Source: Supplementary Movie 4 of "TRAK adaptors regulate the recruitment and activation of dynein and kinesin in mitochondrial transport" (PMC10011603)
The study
The authors rebuild parts of the mitochondrial transport machinery from purified proteins, without cells or mitochondria, and use single-molecule fluorescence imaging to ask how the adaptor TRAK and the calcium-binding protein Miro1 work with the motors kinesin-1 and dynein.

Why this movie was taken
It tests ideas about how calcium might act on this machinery. Three-colour imaging on surface-immobilised microtubules, which have no colour channel of their own here. Rows: Alexa488-labelled full-length human kinesin-1 heavy chain KIF5B (top, cyan), LD555-labelled TRAK1 (middle, red), LD655-labelled Miro1 lacking its membrane anchor (bottom, magenta). Columns: TRAK1 residues 1-360, no added calcium (left); the longer TRAK1 1-532, no added calcium (middle); TRAK1 1-532 with 2 mM calcium (right). All contain 10 nM MAP7, a kinesin-1 cofactor. Exposure 250 ms; the printed clock runs from 0.0 to 74.2 s over 100 frames (about 0.75 s between frames). Scale bar 5 µm.

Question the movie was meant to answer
Which of the three proteins move along microtubules, and which move together, with each TRAK1 fragment and with or without calcium?

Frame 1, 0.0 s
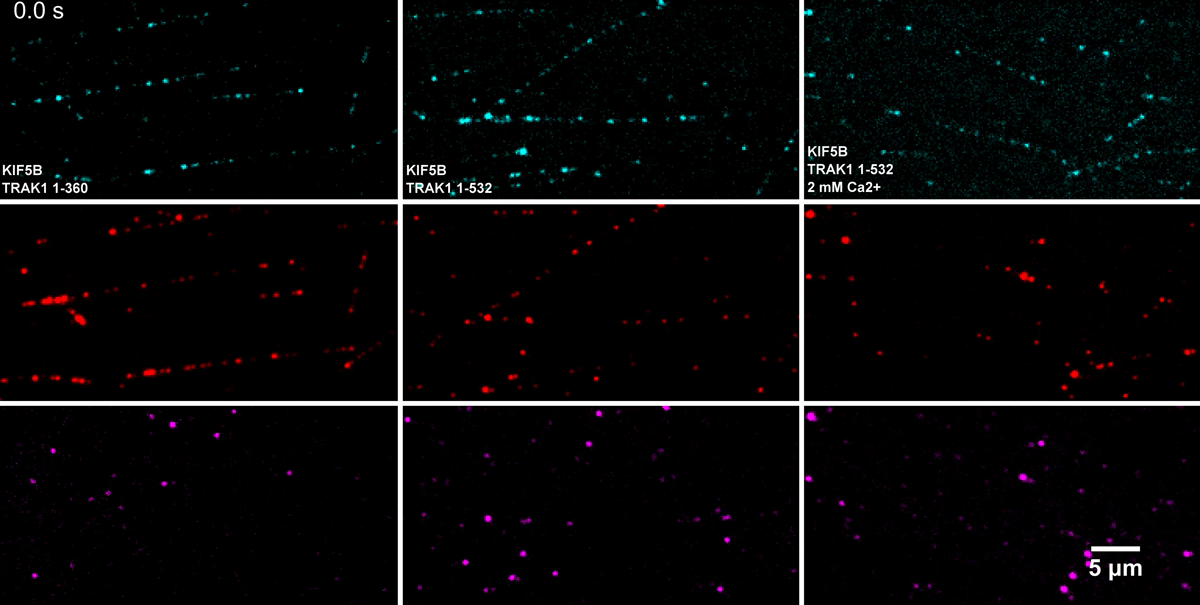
This is a rebuilt fragment of the machinery that carries mitochondria toward microtubule plus ends. Kinesin-1 (KIF5B) is the ATP-driven motor. From other work, it tends to fold into an autoinhibited state; TRAK1 binds and activates it, and MAP7 helps recruit it to the microtubule. Miro1, normally anchored in the outer mitochondrial membrane, binds TRAK1 and carries calcium-binding EF hands, so calcium has been proposed to stop transport by breaking or rearranging these contacts. The shorter TRAK1 retains its kinesin-binding region but probably lacks sequence needed to bind Miro1, so it acts as a control for whether Miro1 travels only through TRAK1.

At the start, KIF5B already decorates microtubules in all three conditions, its puncta lining up along otherwise invisible filaments. TRAK1 1-360 follows the same tracks and is concentrated in bright stretches, perhaps several complexes crowded together. Miro1 beside it is sparse and scattered, tracing no filament. With TRAK1 1-532, several Miro1 spots coincide with TRAK1, and some with KIF5B too; Miro1–TRAK1 overlap is also present in calcium. That suggests complexes, but aggregates or surface-stuck protein could look the same. A single frame cannot show motility; joint movement will be the real test.

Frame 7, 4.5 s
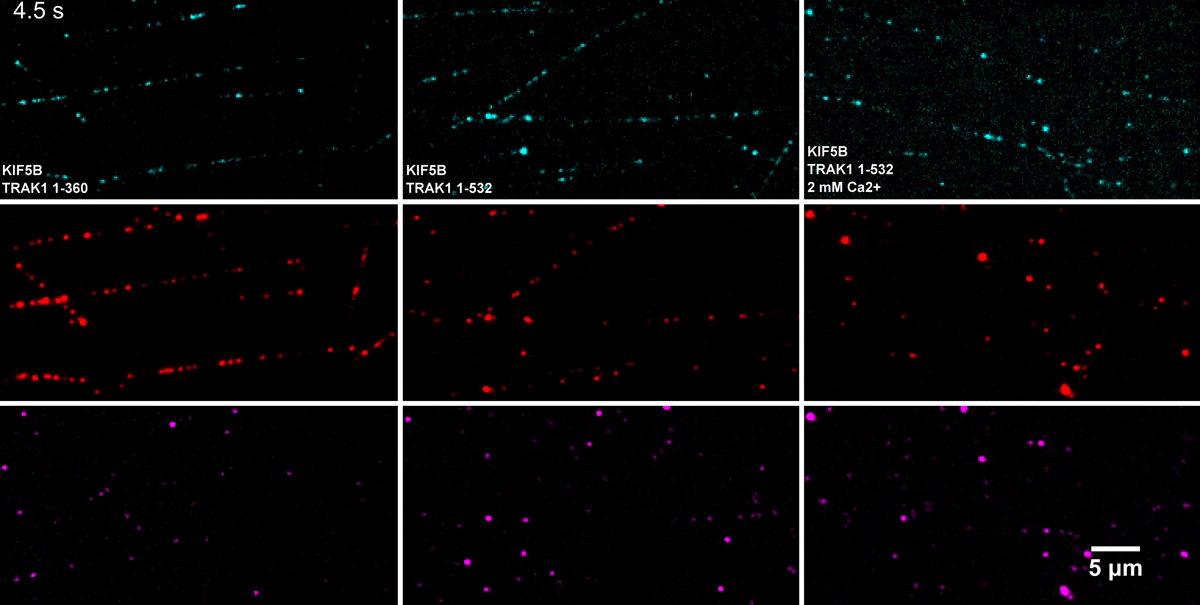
Kinesin-1 is now transporting TRAK1, and in calcium several assemblies carry Miro1 too. The brightest, with TRAK1, Miro1 and KIF5B coinciding, runs nearly 5 µm along one microtubule at about 1 µm/s, then brakes abruptly at about 4.5 s. On another track a Miro1 spot with fainter TRAK1 in register covers about 5 µm at a similar pace, and a third pair runs at about 0.9 µm/s. These speeds fit kinesin-1 stepping and the paths are far too straight for diffusion. So 2 mM calcium does not obligatorily separate Miro1 from TRAK1 or stop the motor. The brightest particle may hold several copies or be an aggregate, but the fainter runners make that a poor explanation for all of it.

Without calcium, TRAK1 1-360 advances along KIF5B-decorated tracks, while a bright KIF5B–TRAK1 cluster creeps more slowly, perhaps hindered by crowding. Miro1 beside it comes and goes without clear directed travel, as expected if TRAK1 1-360 cannot recruit it. With TRAK1 1-532, several bright Miro1 spots stay put, so colocalisation alone does not mean transport. A fainter Miro1 on the long track already moves about 2 µm with TRAK1 in register, at roughly 0.4 µm/s.

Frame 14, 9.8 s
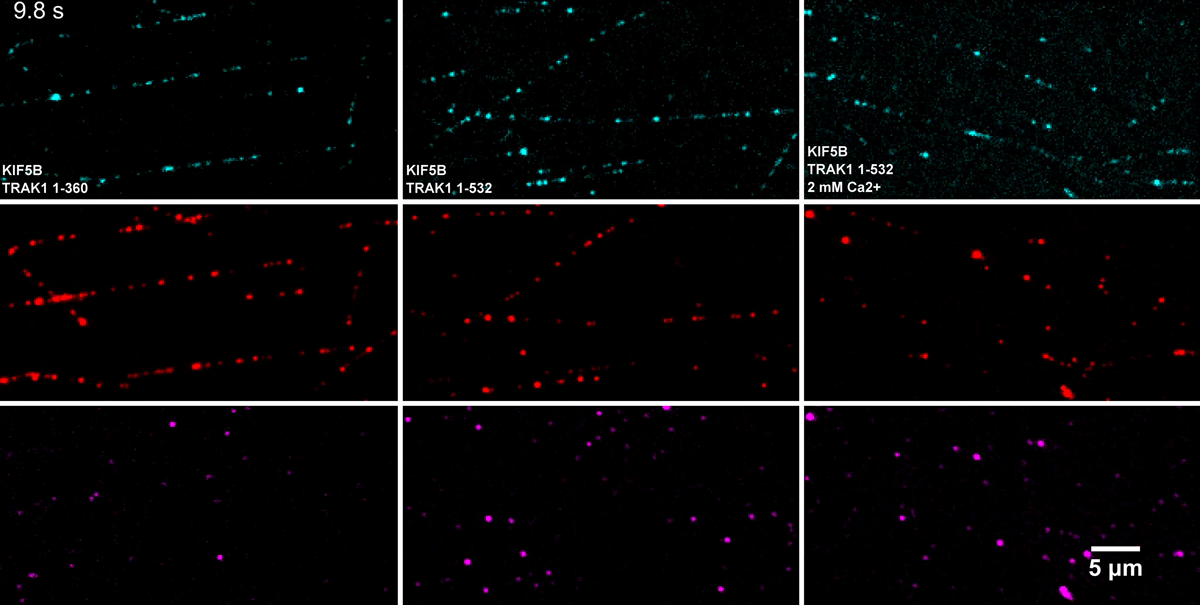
Without calcium, TRAK1 1-532 moves a bright three-protein assembly as well: beside a stationary three-protein spot, another one shifts about 1.7 µm along its KIF5B-decorated microtubule, with TRAK1 and Miro1 in register throughout. At about 0.3 µm/s and in uneven advances, it is slower than the calcium runs, probably because it pauses or meets obstacles.

In calcium, the Miro1 spot that has been running since the start advances another 2 µm or so between 7.5 and 9.8 s along its KIF5B track, with a fainter TRAK1 spot coinciding. Its steady pace over about 10 µm shows that fast travel is not peculiar to bright, possibly aggregated particles. The brightest assembly has changed gear: after its fast run it now creeps at about 0.1 µm/s with both TRAK1 and Miro1 still aboard, so slowing did not come from the two proteins separating. Load, a second attachment or surface contact may hold it back.

With TRAK1 1-360, motor–adaptor complexes gather where two microtubules cross, and KIF5B brightens sharply there from about 8 s. The crossing probably acts as a roadblock, while other TRAK1 keeps moving. Miro1 neither joins this pile-up nor shows a sustained run.

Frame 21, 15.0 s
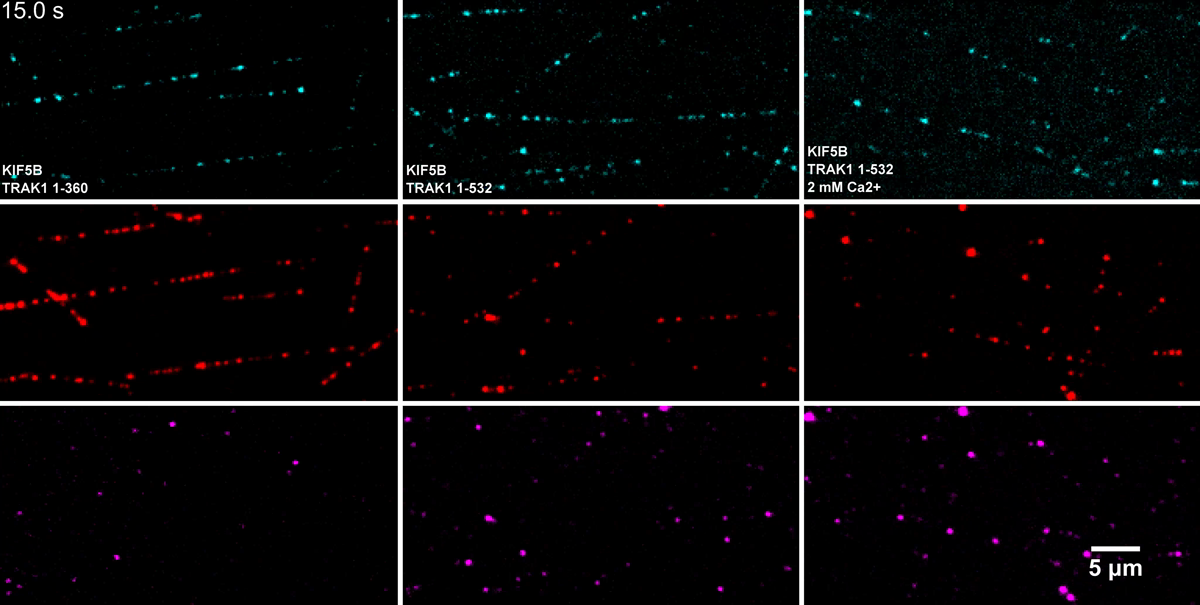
Calcium-exposed TRAK1 1-532 keeps carrying Miro1. The Miro1 spot that has been running since the start continues another 5 µm or so along the same microtubule at about 1 µm/s, with faint TRAK1 in register. A bright KIF5B cluster runs at similar speed a few micrometres ahead without obvious TRAK1 or Miro1, so some motors may travel unaccompanied, perhaps aided by MAP7. The large three-protein particle still only creeps.

Without calcium, the mobile TRAK1 1-532–Miro1 spot covers about 2 µm at roughly 0.4 µm/s, then reaches its stationary neighbour; TRAK1 and Miro1 become unresolved there together. That neighbour sits where the KIF5B-decorated track stops, at the end the motors walk toward, so the complexes are probably collecting at a microtubule plus end. Whether they bind each other there or merely queue is unclear.

With TRAK1 1-360, the crossing proves a leaky roadblock: KIF5B there dims and splits while part of the TRAK1 pile-up advances nearly 3 µm beyond it. Miro1 spots appear, vanish or stay fixed without joining this traffic, strengthening the case that its transport needs the longer TRAK1.

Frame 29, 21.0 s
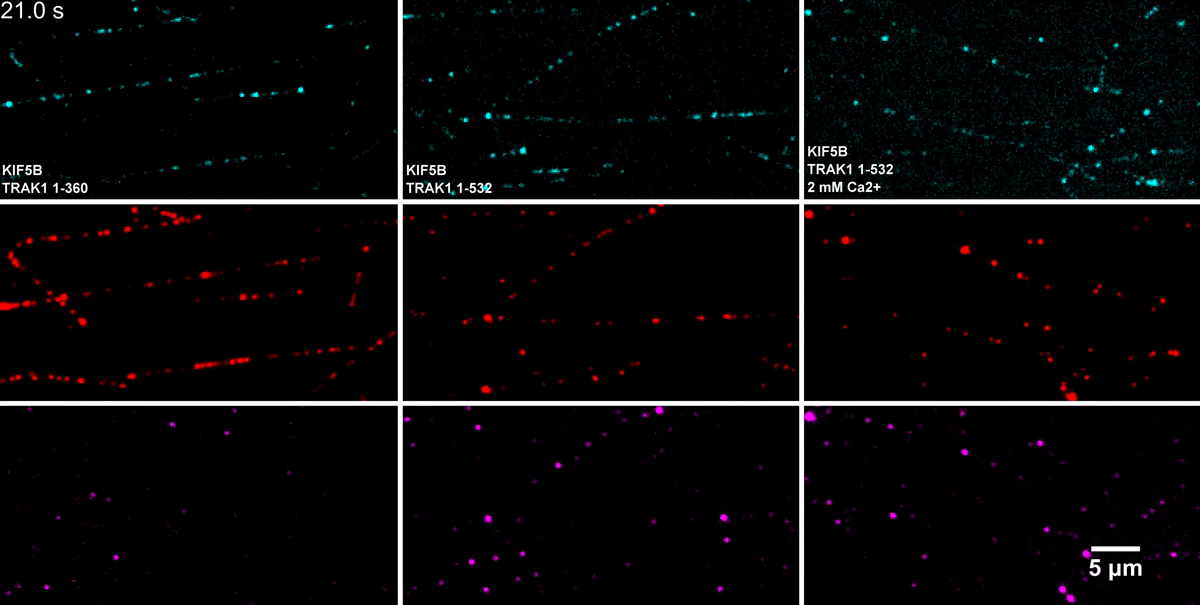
Without calcium, TRAK1 1-532 now supports fast Miro1 transport. One bright Miro1 spot travels about 4.5 µm in 6 s (roughly 0.75 µm/s) along a KIF5B track, with TRAK1 close by. Several fainter Miro1 spots line an oblique microtubule also bearing KIF5B and TRAK1, and one there moves a few micrometres in the same direction. The earlier slow run was therefore not the system's limit.

In calcium, a Miro1 spot keeps running at about 1 µm/s until it reaches a nearly stationary Miro1 spot and becomes unresolved from it, so 2 mM calcium still does not block transport.

The TRAK1 1-360 control is less clean than I suggested: one Miro1 spot slides about 2 µm along a KIF5B track by 18.8 s, though its TRAK1 partner is ambiguous. Weak binding to kinesin-1 or to this fragment could explain it, so the longer TRAK1 may favour Miro1 transport rather than be strictly required. Meanwhile KIF5B and TRAK1 1-360 advance together on a short track at about 0.7 µm/s, and a TRAK1 cluster elsewhere lengthens into a row, perhaps a queue.

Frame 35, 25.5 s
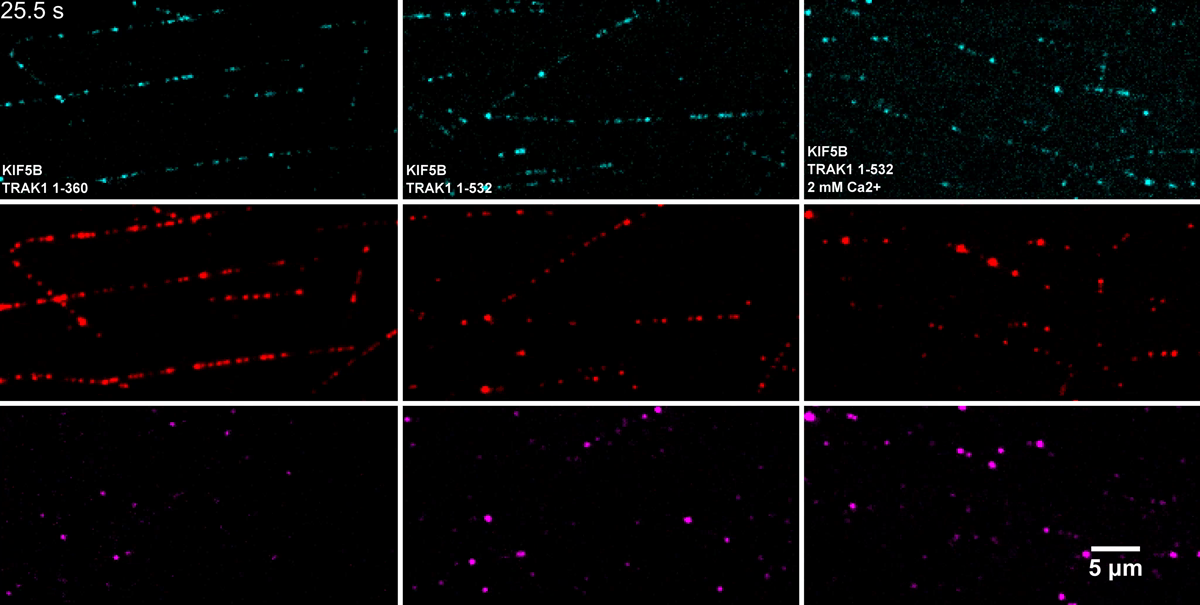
TRAK1 1-532 carries Miro1 at nearly the same pace with or without calcium. Without it, a bright Miro1 spot goes another 3.7 µm or so in 4.5 s (about 0.8 µm/s) along a KIF5B–TRAK1 track. In 2 mM calcium, the Miro1 spot that had met a stationary one passes that site without stopping and covers about 5 µm at roughly 1 µm/s, with TRAK1 in register. It has now come some 25 µm since the start, so the Miro1–TRAK1 link outlasts long runs in calcium.

A large TRAK1–Miro1 particle also appears abruptly in calcium at 22.5 s, then stays put. It probably landed from solution, so the two proteins may already be associated before contacting the microtubule, perhaps as an aggregate. On the oblique calcium-free track, a Miro1 spot disappears after 22.5 s while KIF5B persists nearby; detachment or bleaching could explain this.

With TRAK1 1-360, crowded TRAK1 and KIF5B stretches separate into spaced puncta, suggesting a queue that clears. Miro1 spots flicker without a convincing run, so the earlier slide still looks exceptional.

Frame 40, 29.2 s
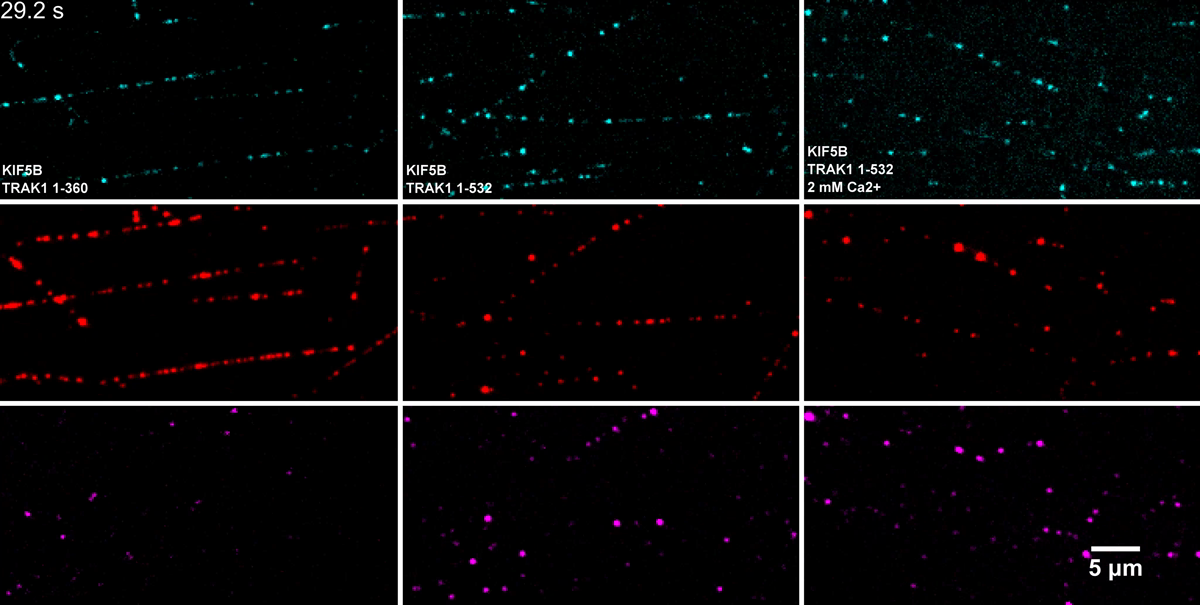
Without calcium, TRAK1 1-532 now starts a Miro1 run in mid-track. The bright Miro1 spot continues another 3 µm at about 0.8 µm/s. At 27.8 s, a second Miro1 spot of similar brightness appears roughly 4 µm ahead and moves off in the same direction at a similar speed, with TRAK1 puncta at both. It probably landed as a preassembled complex already able to engage the track. More Miro1 spots now line the oblique microtubule too.

In calcium, the long Miro1 run continues for about 2.5 µm at a slightly slower 0.7 µm/s, with faint TRAK1. A large TRAK1–Miro1 particle also starts up: still until about 27.8 s, it then moves over 1 µm with both proteins in register. Stationary assemblies are therefore not permanently stuck; motors may need time to overcome a second attachment.

TRAK1 1-360 forms an almost continuous procession on one track. On the sharply bent microtubule, scattered puncta bunch into a clump just past the bend, like a convoy held up behind a slow leader. Miro1 joins neither.

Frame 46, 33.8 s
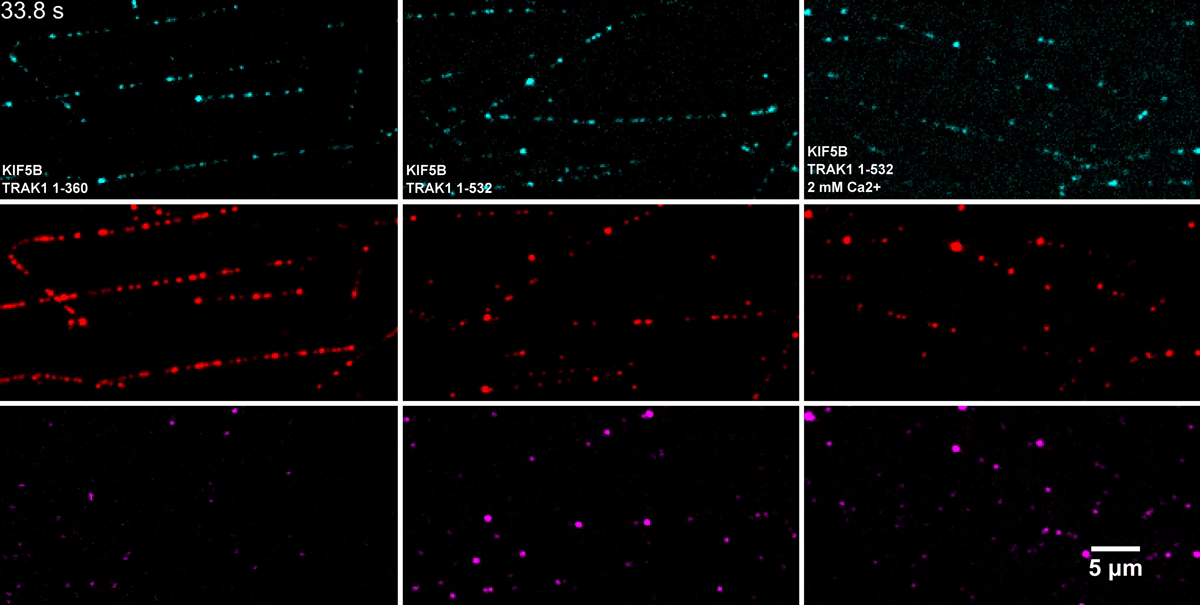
Calcium does not stop a two-protein particle once it starts moving: the TRAK1 1-532–Miro1 assembly that had just broken free travels another 2 µm or so at about 0.7 µm/s, with both proteins in register. Near 32 s it reaches the slowly creeping TRAK1–Miro1 particle ahead on the same KIF5B track and becomes unresolved from it. Whether they fuse or queue is unclear. A Miro1 spot nearby without obvious TRAK1 vanishes late, by detachment or bleaching.

Without calcium, the two successive Miro1 runs separate. The leader keeps a steady 0.9 µm/s, while the follower slows to about 0.3 µm/s, so their spacing grows from about 4.5 to 7 µm. TRAK1 stays with both, so the slowing probably reflects a local obstacle or fewer engaged motors, not loss of the adaptor.

With TRAK1 1-360, the clump past the bend opens into a string of puncta that moves on toward the crossing, as a convoy clearing a hold-up would, not a true aggregate. KIF5B brightens within about 2 s, by 33 s, at the end of the short track that motors leave from, so it probably landed there rather than walking in. Miro1 shows no clear run there.

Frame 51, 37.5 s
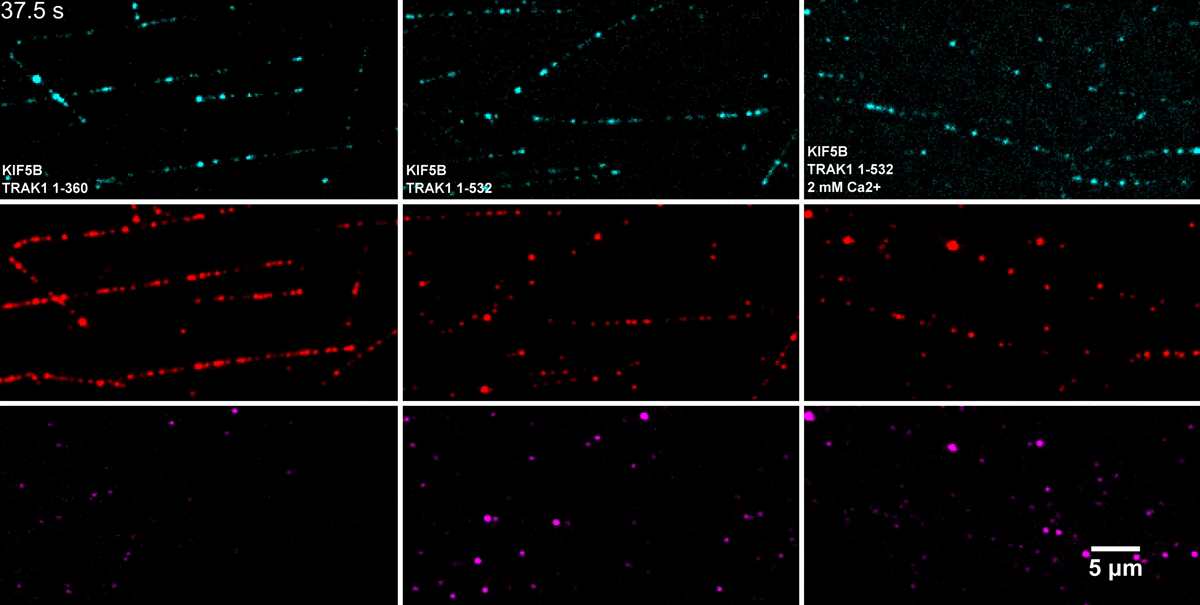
Without calcium, TRAK1 1-532 now appears to keep its place while Miro1 is lost. The slowed follower almost stalls, then its Miro1 signal disappears in one step near 36.8 s, though a pair of TRAK1 puncta persists at that spot. Miro1 may have dissociated from an adaptor still on the track, but bleaching would look the same. The leader brakes too, from roughly 1 µm/s to about 0.4 µm/s after 35.2 s. On the oblique microtubule a Miro1–TRAK1 pair creeps about 1 µm in register, so slow joint transport also occurs here, without calcium.

In calcium, Miro1 and TRAK1 spots coincide along one KIF5B track, while KIF5B builds into a short bright stretch on another from about 36 s, without equally bright TRAK1 or Miro1.

With TRAK1 1-360, KIF5B brightens beside the crossing at 36.0 s and at the crossing itself by 36.8 s. Both patches stay put, so that roadblock seems to be refilling with motors, some probably landing from solution. Miro1 again makes no convincing run.

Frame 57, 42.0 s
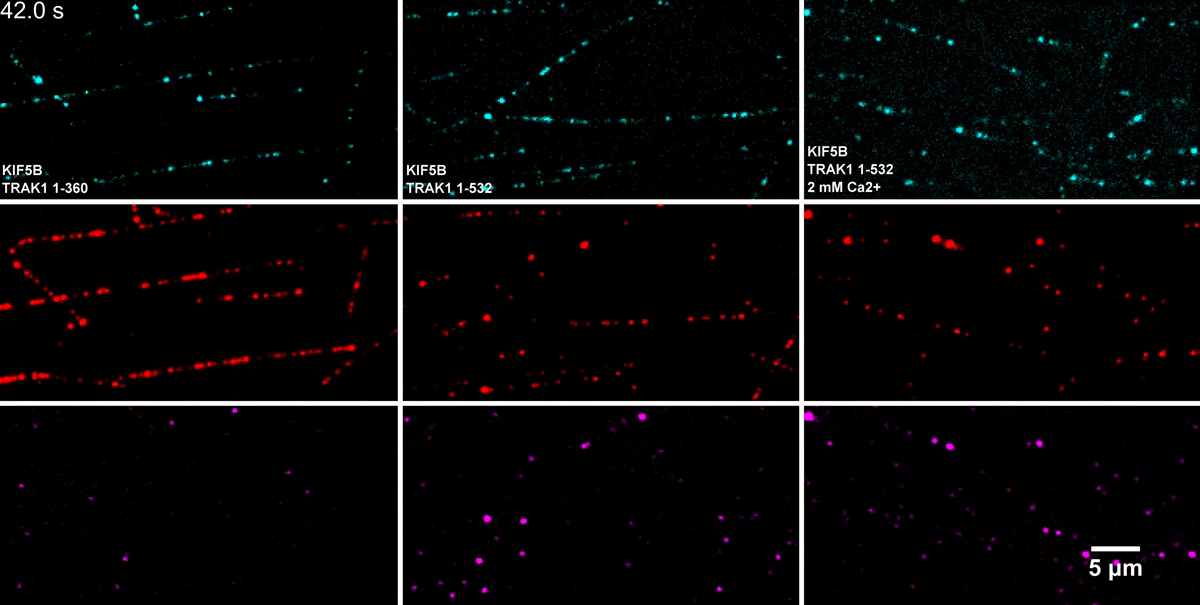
In calcium, two TRAK1 1-532–Miro1 particles that met near 32 s now come apart. Their joint spot elongates at about 40.5 s and resolves into two by 42.0 s, roughly 1.5 µm apart along the KIF5B track. Each has both TRAK1 and Miro1, so the particles probably queued or stuck temporarily rather than fused, and calcium did not separate the proteins even under the likely pull of a motor.

Without calcium, the bright leading Miro1 recovers from its braking, covering about 3.3 µm at roughly 0.7 µm/s with a brief pause. TRAK1 beside it is faint at best by the end, so its link to the adaptor is less certain here. On the oblique microtubule, two Miro1 spots converge while TRAK1 there brightens and creeps over 1 µm, suggesting that a second complex caught up with a slow one.

With TRAK1 1-360, KIF5B at the crossing disperses again, confirming a leaky block. A crowded TRAK1 stretch farther along barely moves, and Miro1 still makes no convincing run.

